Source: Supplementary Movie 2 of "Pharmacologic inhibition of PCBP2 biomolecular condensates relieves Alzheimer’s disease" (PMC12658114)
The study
The authors examine PCBP2, an RNA-binding protein, in Alzheimer's disease brain tissue, mouse models and cultured human SH-SY5Y neuroblastoma cells. They ask how the protein is distributed in cells and what kind of assemblies it forms.

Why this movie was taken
It tests the physical nature of the bright PCBP2 clusters, which the paper calls condensates, in living cells. SH-SY5Y cells stably expressing mCherry-tagged PCBP2 (red) were treated with 1.5% 1,6-hexanediol, a chemical commonly used to probe assemblies held together by weak interactions, and imaged at once by time-lapse confocal microscopy. Blue is most likely the nuclear DNA dye Hoechst, used in the paper's related live imaging; the movie's caption does not say. Single panel with the two colours merged. According to the methods, images were taken every 1 min for the first 15 min, then every 2 min, continuing for 60 min; so the frame interval is not constant. No clock or scale bar is visible in the frames checked.

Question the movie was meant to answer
Does the distribution of mCherry-PCBP2 in the cell change during exposure to 1,6-hexanediol, and if so, how and when?

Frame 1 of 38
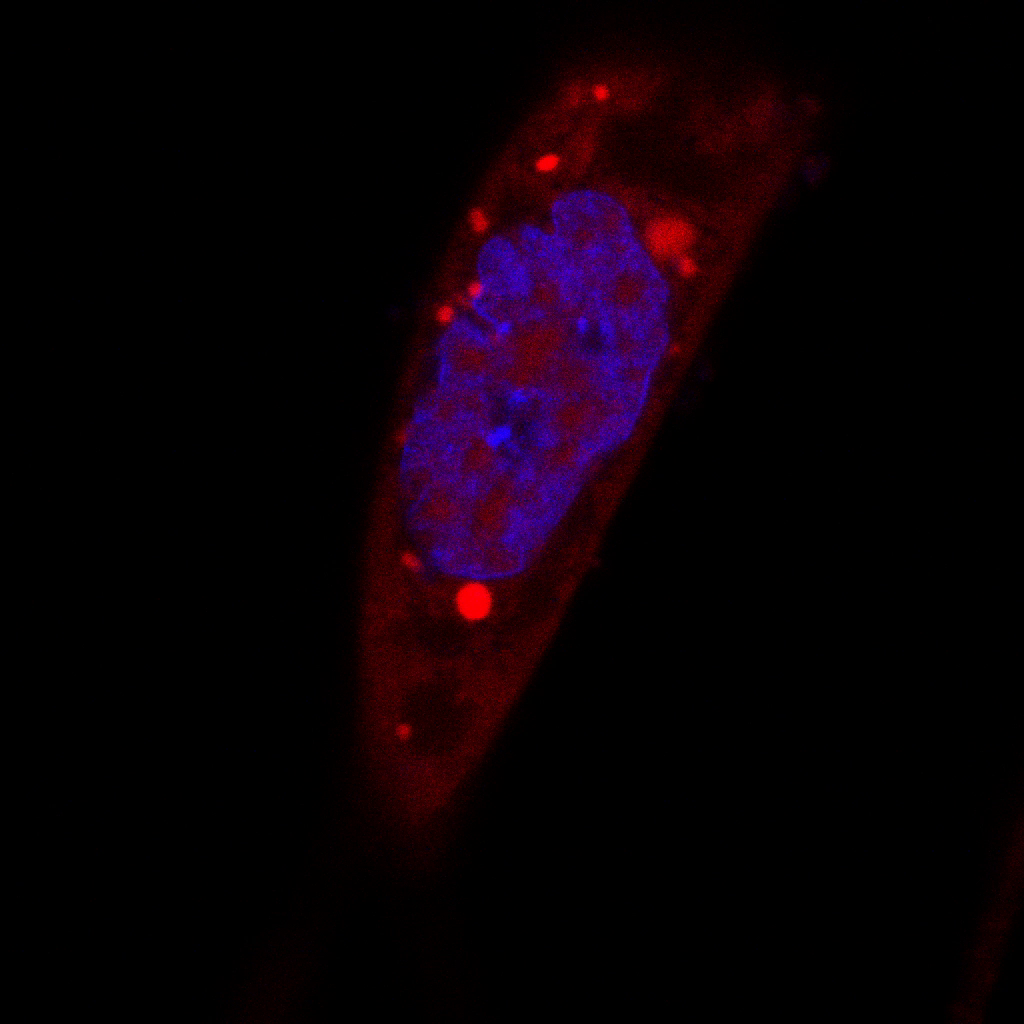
PCBP2 binds C-rich RNA through its KH domains and helps control RNA stability, splicing and translation, working in both nucleus and cytoplasm. In this SH-SY5Y cell, mCherry-PCBP2 occupies two states: a dilute pool in cytoplasm and nucleus, somewhat stronger in the nucleus, and about a dozen concentrated cytoplasmic clusters. The largest compact cluster sits just beyond one pole of the nucleus; its smooth, round outline fits a droplet shaped by surface tension, though shape alone does not prove fluidity. A broader, dimmer body lies near the opposite end, perhaps partly out of focus, and small clusters line the nuclear edge, including its deep infolding. Inside the nucleus, PCBP2 is strongest in DNA-poor pockets, probably interchromatin space, and forms no bodies as bright as the cytoplasmic ones.

1,6-Hexanediol weakens the hydrophobic contacts that hold many liquid-like condensates together, so such clusters should release PCBP2 into the dilute pool, while solid aggregates should resist. Clusters enclosed by membrane, such as lysosomes that have accumulated acid-stable mCherry, might also persist. Imaging began right after hexanediol was added, so this is the earliest treated state, not an untreated baseline: the clusters are still intact, and the cell is elongated with a continuous nuclear outline.

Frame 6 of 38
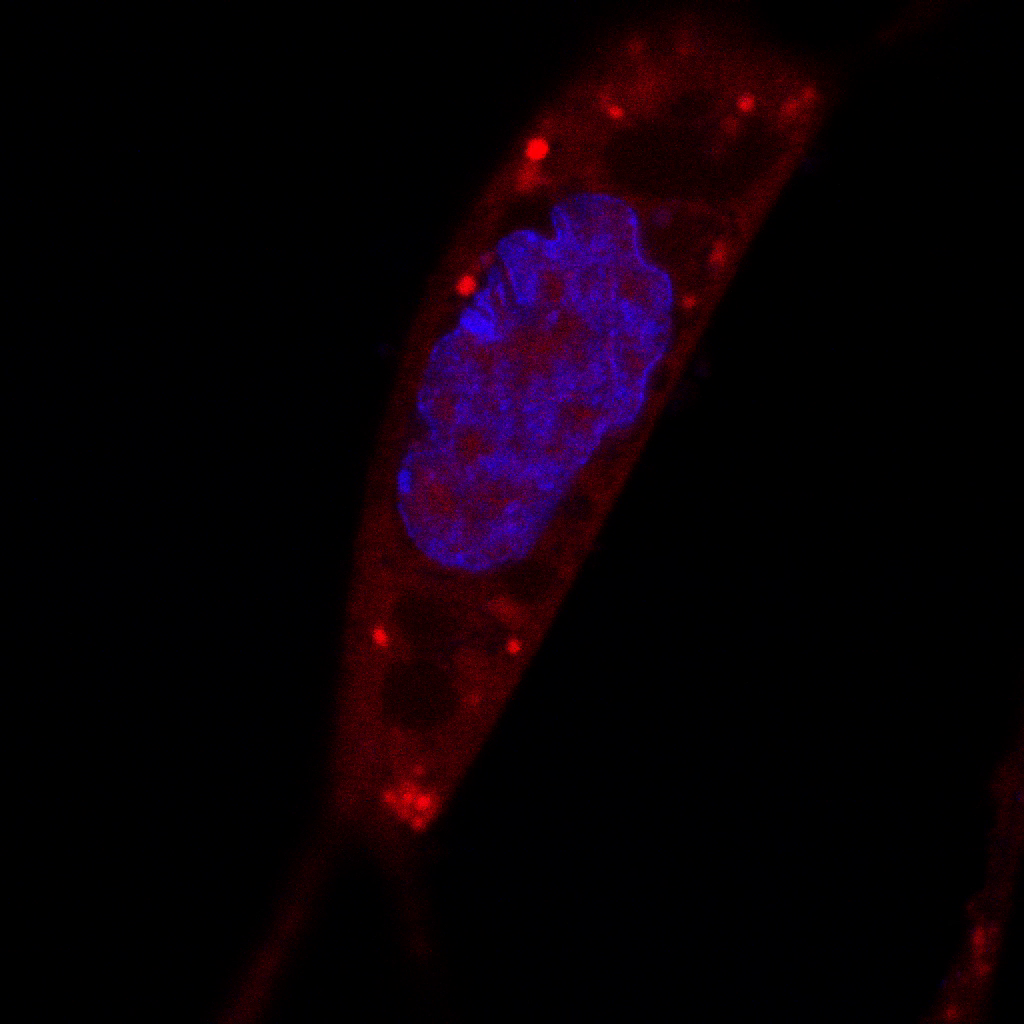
Hexanediol has not caused a general release of PCBP2 in about the first five minutes, but the two largest clusters have gone from view. The one beyond the nuclear pole shifts away and looks oval for one frame, then is missing a minute later. The broader body sharpens into a rounded mass, supporting the idea that it began out of focus, and vanishes only in the latest interval. Each loss is abrupt, without visible gradual dimming. Rapid dissolution is possible, but so is movement out of the optical section: processes at the tapered end become clearer and nuclear landmarks change, so the focal plane has probably shifted.

Small clusters persist, change position, and now gather where the processes leave the cell body. They may be hexanediol-resistant, or simply not yet dissolved; transport, fragmentation and focus could all contribute. The nuclear infolding looks more pleated, perhaps from mechanical or osmotic stress, while the nucleus remains intact.

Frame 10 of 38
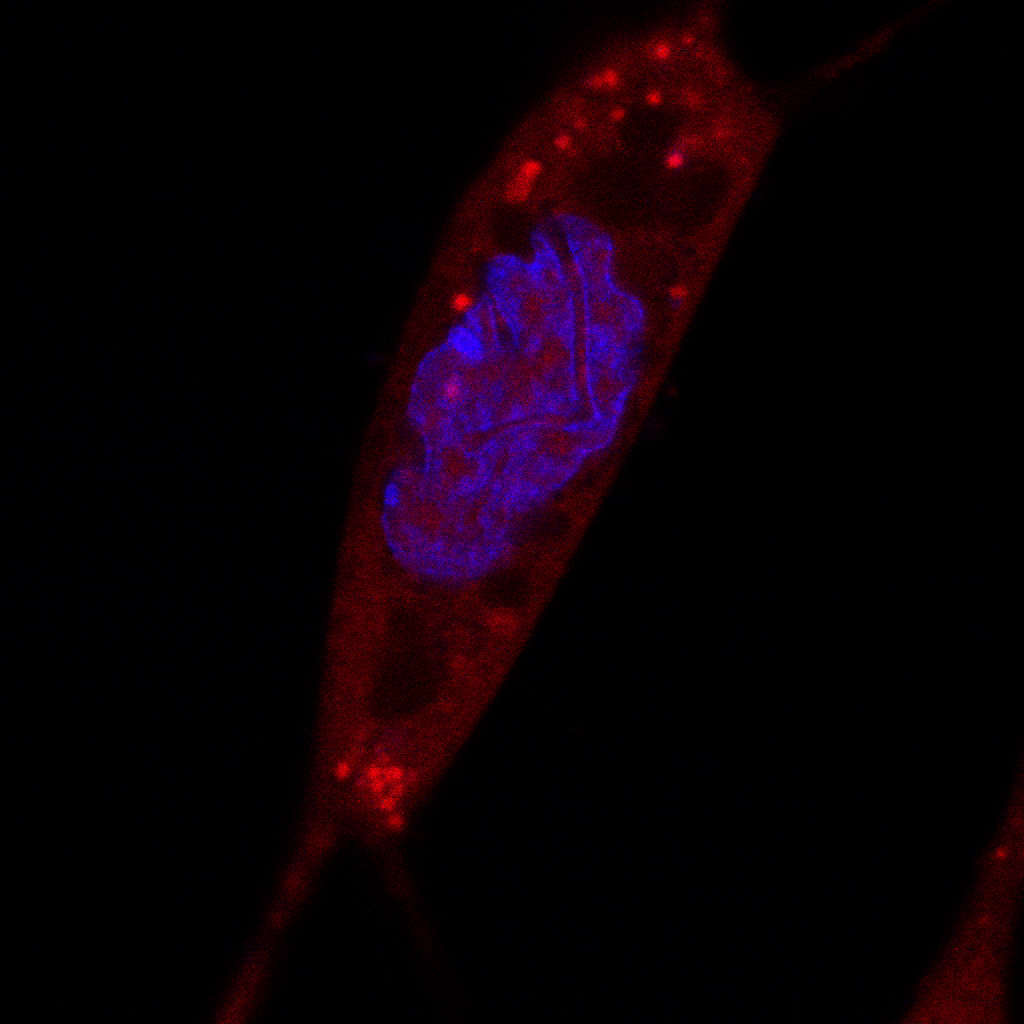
At roughly nine minutes, small PCBP2 clusters still resist hexanediol: the tapered-end group persists and the blunt end shows more distinct puncta. Their turnover between frames fits intracellular movement, though the neighbouring cell and processes filling in suggest continuing focal drift, so a higher count need not mean new assembly. The bright cluster beside the nuclear pole meets a dimmer body, and together they stay elongated for several minutes. A fluid droplet would usually round up, so these are probably adjacent, tethered, very viscous or membrane-bound bodies. One blunt-end punctum clearly carries DNA-dye signal, which could mean dye trapped in an acidic compartment, leaving the lysosome explanation open. A single punctum also overlies the nucleus in the current frame, perhaps lodged in a fold.

The nucleus is shrinking and folding. Its profile loses about a tenth of its area in these four minutes and acquires two long, DNA-lined furrows meeting at an angle, with PCBP2 signal in the gap. An envelope with too little volume inside it would buckle this way, though a new focal level may reveal some of the folds. In mouse embryonic stem cells, the same 1.5% dose reduced nuclear size within 10 minutes (PMC8369800). Cytoplasmic PCBP2 is about 15% brighter than at the start, from concentration, release or focus. One blunt-end corner draws inward while keeping its thin process, suggesting retraction as hexanediol stresses the cell.

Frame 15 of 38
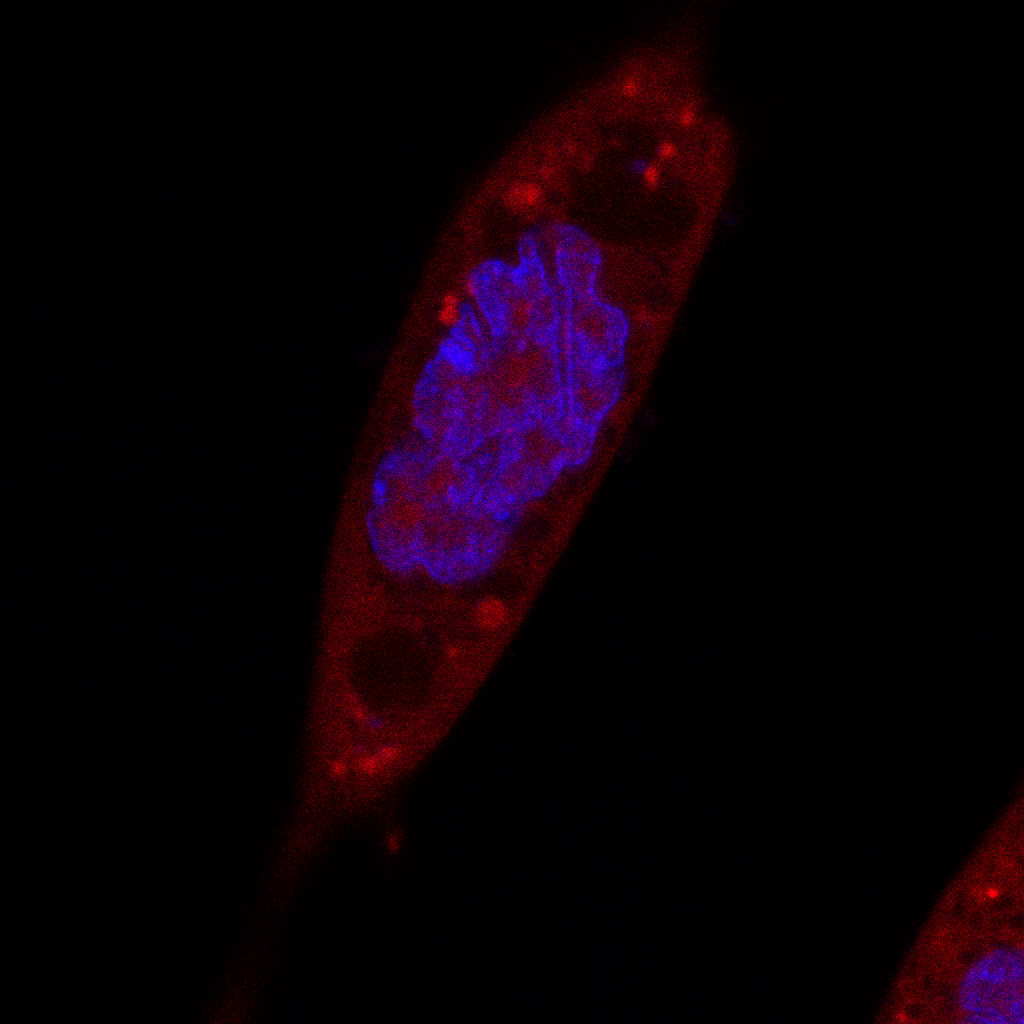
By about 14 minutes, small PCBP2 clusters still survive in hexanediol, but strongly contrasted ones are about half as many as at nine minutes. The cytoplasmic pool stays roughly a tenth brighter than at the start. Clusters held only about 14% of the cytoplasmic signal in the first section, so even complete release would brighten the pool modestly; this rise could be release, but the nuclear pool and DNA dye brighten similarly, as shrinkage or focus would also cause. Most blunt-end puncta drop out within one minute and the tapered-end group dims, just as the fine processes and transverse nuclear furrow fade. Some puncta return two minutes later, so a shifting focal plane probably explains much of this loss, though partial dissolution remains possible. Two or three puncta stay bunched beside the nuclear pleats without visibly merging, suggesting tethering or limited fluidity.

The DNA-dye spot at the blunt end now sits beside a PCBP2 punctum, which weakens my earlier suggestion that the dye marks the clusters themselves; these may be separate neighbouring compartments.

The PCBP2-free compartment toward the tapered end becomes rounder, as a swelling, membrane-bound vacuole would, and the blunt corner rounds off. Both fit osmotic or mechanical stress, although a different optical section could contribute. The nucleus remains intact but lobed.

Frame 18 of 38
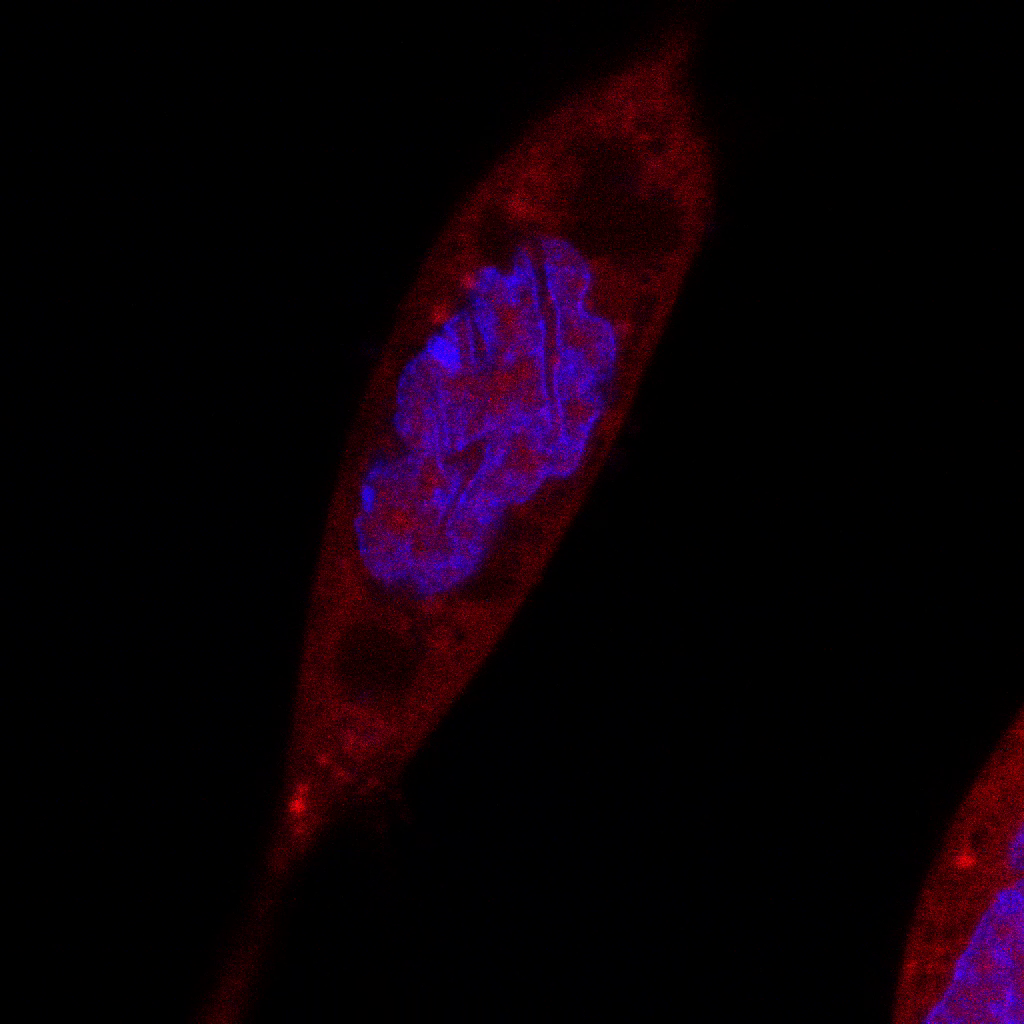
By about 19 minutes in hexanediol, fewer compact PCBP2 clusters are visible, although some clearly survive: those with strong contrast fall from about eight to three. The blunt-end puncta persist to about 15 minutes and are gone at the next two-minute time point, while those beside the nuclear pleats dim. The vacuole edge there blurs at the moment of loss, so focus contributes; but by the current frame the edge is sharp again and the puncta are still missing. The angled nuclear furrow has also reopened and the long process is clearer, landmarks that accompanied abundant blunt-end puncta around nine minutes. A focus shift is therefore a less complete explanation this time, and partial dissolution or relocation gains support.

The cytoplasmic pool brightens for one time point at about 15 minutes and then settles about a tenth above its starting level, so there is no lasting step that would mark a release. One intense cluster appears at the tapered-side nuclear pole and is gone two minutes later, more like passage through the optical section than rapid assembly and dissolution. At the tapered end, puncta rearrange, with one bright cluster now at the process base, perhaps transported there. A neighbouring cell also keeps a punctum, so resistance is not unique to this cell.

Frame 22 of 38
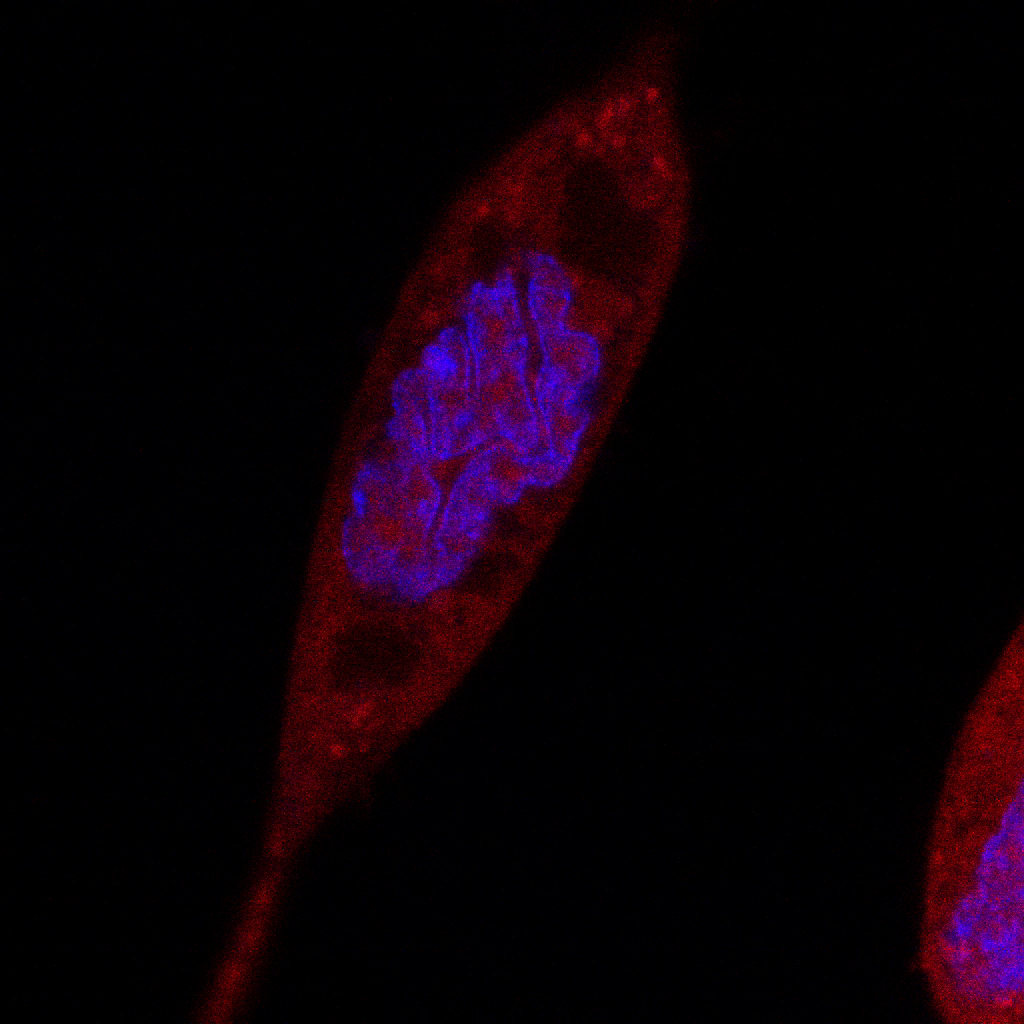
PCBP2 puncta are again distinct at the blunt end after roughly 27 minutes in hexanediol. They emerge over successive two-minute time points, from faint spots to a group of about half a dozen, but are smaller and fainter than the clusters seen there at 14 to 15 minutes. Their disappearance was therefore not complete, yet the old brightness has not returned. The same clusters may have come back into the section after losing some PCBP2 or lying partly out of focus. Reassembly is also possible: in mouse embryonic stem cells, 1.5% hexanediol first dissolved nuclear condensates and aggregates reappeared with longer exposure, probably through shrinkage and crowding (PMC8369800).

Losses elsewhere are abrupt: the intense cluster at the process base and the neighbour's punctum are both missing at the first new time point, while smaller puncta persist near the tapered end. One punctum beside the nuclear pleats lasts until the latest interval. Cytoplasmic and nuclear PCBP2 are both about 16% brighter than at the start. The DNA dye has gained about as much, so a shrinking cell concentrating its contents explains the rise at least as well as release.

The nucleus stays intact, but its profile is now about a fifth smaller than at the start; its furrows widen and its outline becomes more scalloped, as an envelope buckling around a shrinking volume would. The tapered-end vacuole now looks flatter and less sharp, so its earlier rounding need not mean sustained swelling.

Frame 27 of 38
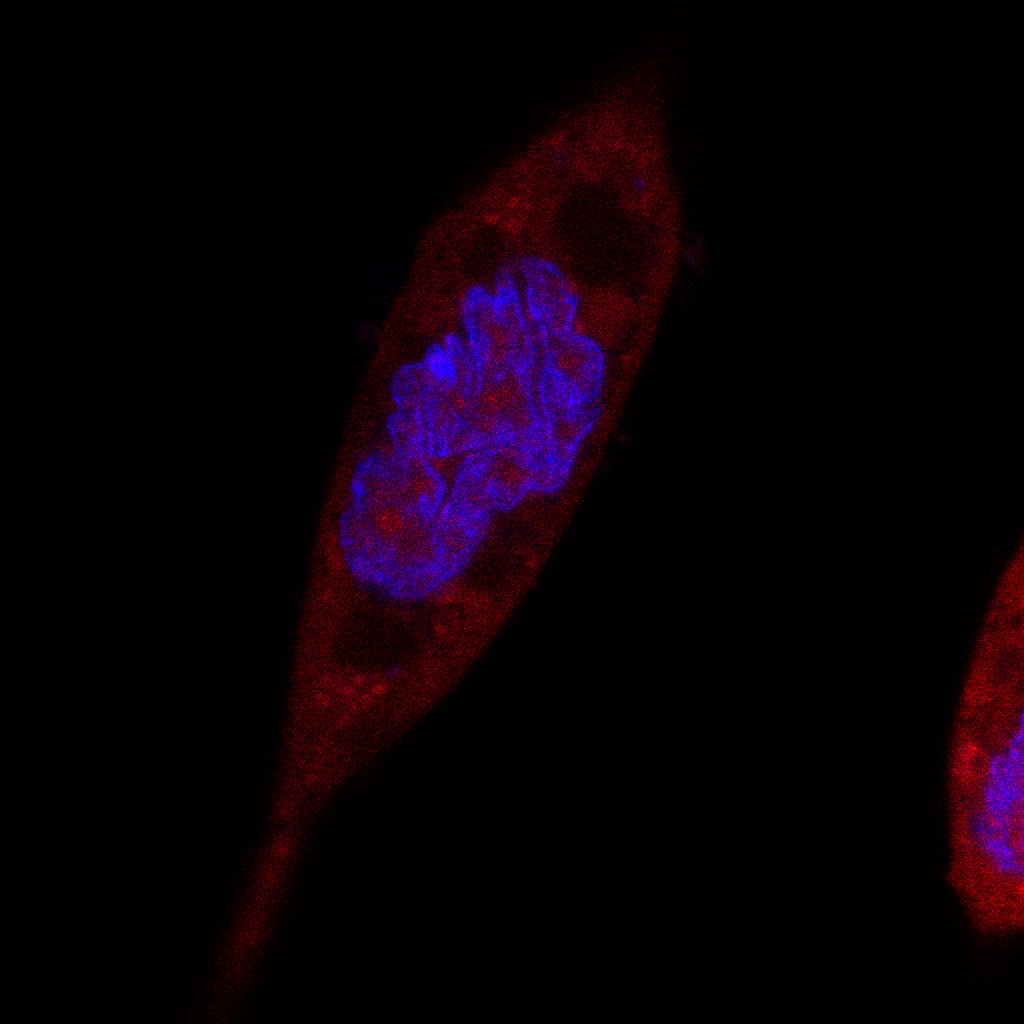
By about 37 minutes in hexanediol, PCBP2 clusters are fewer and fainter in this section, but still not completely lost. The blunt-end group drops out within one two-minute interval, while the tapered-end puncta dim, recover and finish as a loose, weak patch. The cytoplasmic pool stays raised until about 33 minutes, then falls back to near its starting level, most sharply in the latest interval. Released protein would not vanish so quickly, so at least this fall is probably a change of section, with bleaching a possible contributor.

One intense cluster appears beside the bulging nuclear edge at about 31 minutes, stays for two time points, then is gone. It overlaps DNA-dye signal, most when it lies closest to the chromatin, so the overlap does not show that it is an acidic compartment. A smoother, dimmer PCBP2 patch fills the notch at the nuclear shoulder through the whole interval, near where the broad body lay before it vanished; it could be that body out of focus, a remnant of it, or dense cytoplasm.

In the latest interval the furrows narrow and the long process fades, again fitting a new focal level. The blunt shoulder becomes angular and the neighbour's near end pulls back while this cell barely moves, probably reflecting cortical contraction or weakening adhesion. A small PCBP2-positive body lies outside the cell beside the long process at about 35 minutes and is gone two minutes later, perhaps shed material drifting past.

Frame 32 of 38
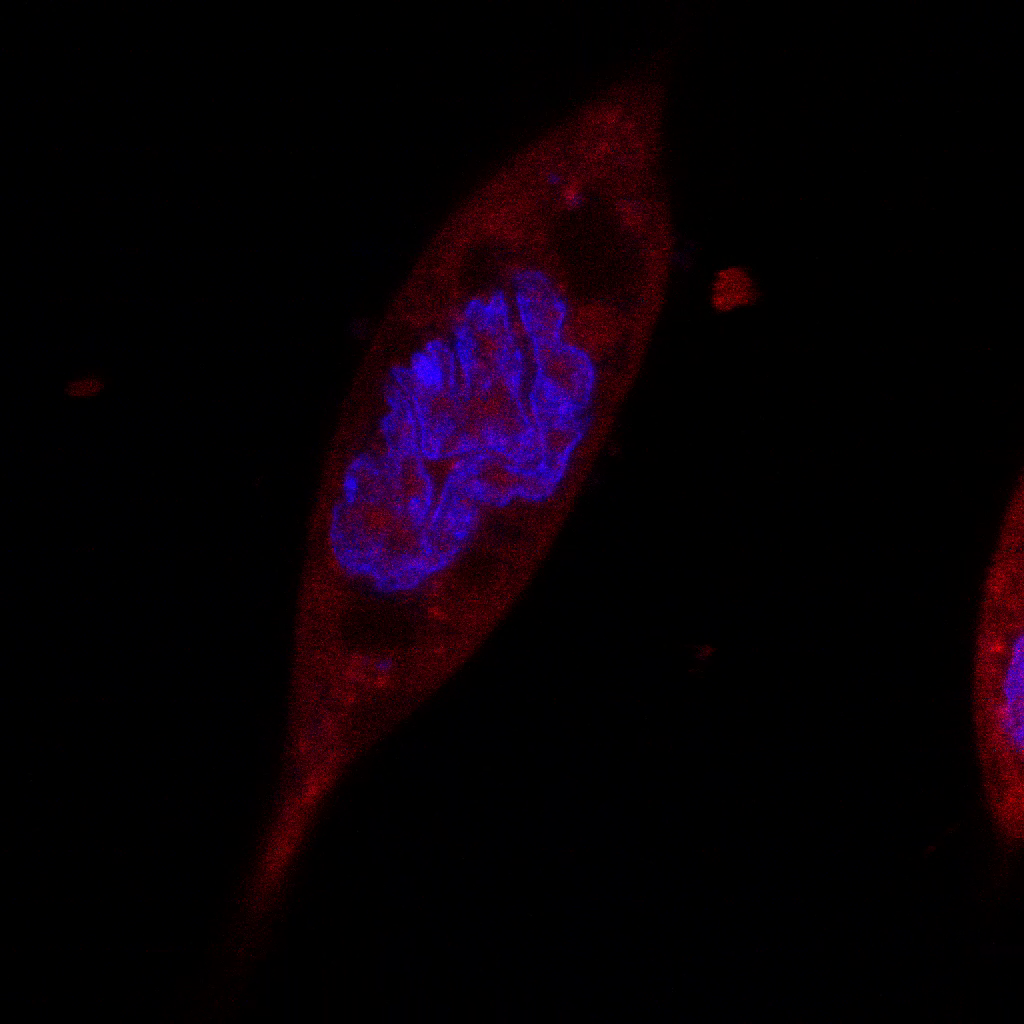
PCBP2 clusters still persist in weak groups after roughly 47 minutes in hexanediol, and the cytoplasmic pool holds steady near its starting level, so nothing here marks a new release. At the blunt end, a punctum emerges about 41 minutes in and is present in the current frame, touching a DNA-dye spot. Dye spots also sit among the tapered-end puncta, so clusters may neighbour acidic compartments, though the overlap is too partial to show they lie inside them. The smooth PCBP2 patch at the nuclear shoulder remains.

mCherry-PCBP2 signal outside the cell becomes frequent, as irregular bodies without DNA dye. One lingers beside the blunt flank while others come and go, so they are probably drifting fragments or blebs shed by stressed cells. None is seen budding from this cell, and they should not be counted as condensates.

The neighbour keeps its puncta as its near end retracts further. In this cell the angular shoulder smooths, so that shape was transient. The process base brightens while the visible distal part shortens at every time point. Such a steady change fits cytoplasm withdrawing along a retracting process better than random focus jitter, although slow focal drift could mimic it. The nucleus remains intact, with its blunt-pole cleft wider.

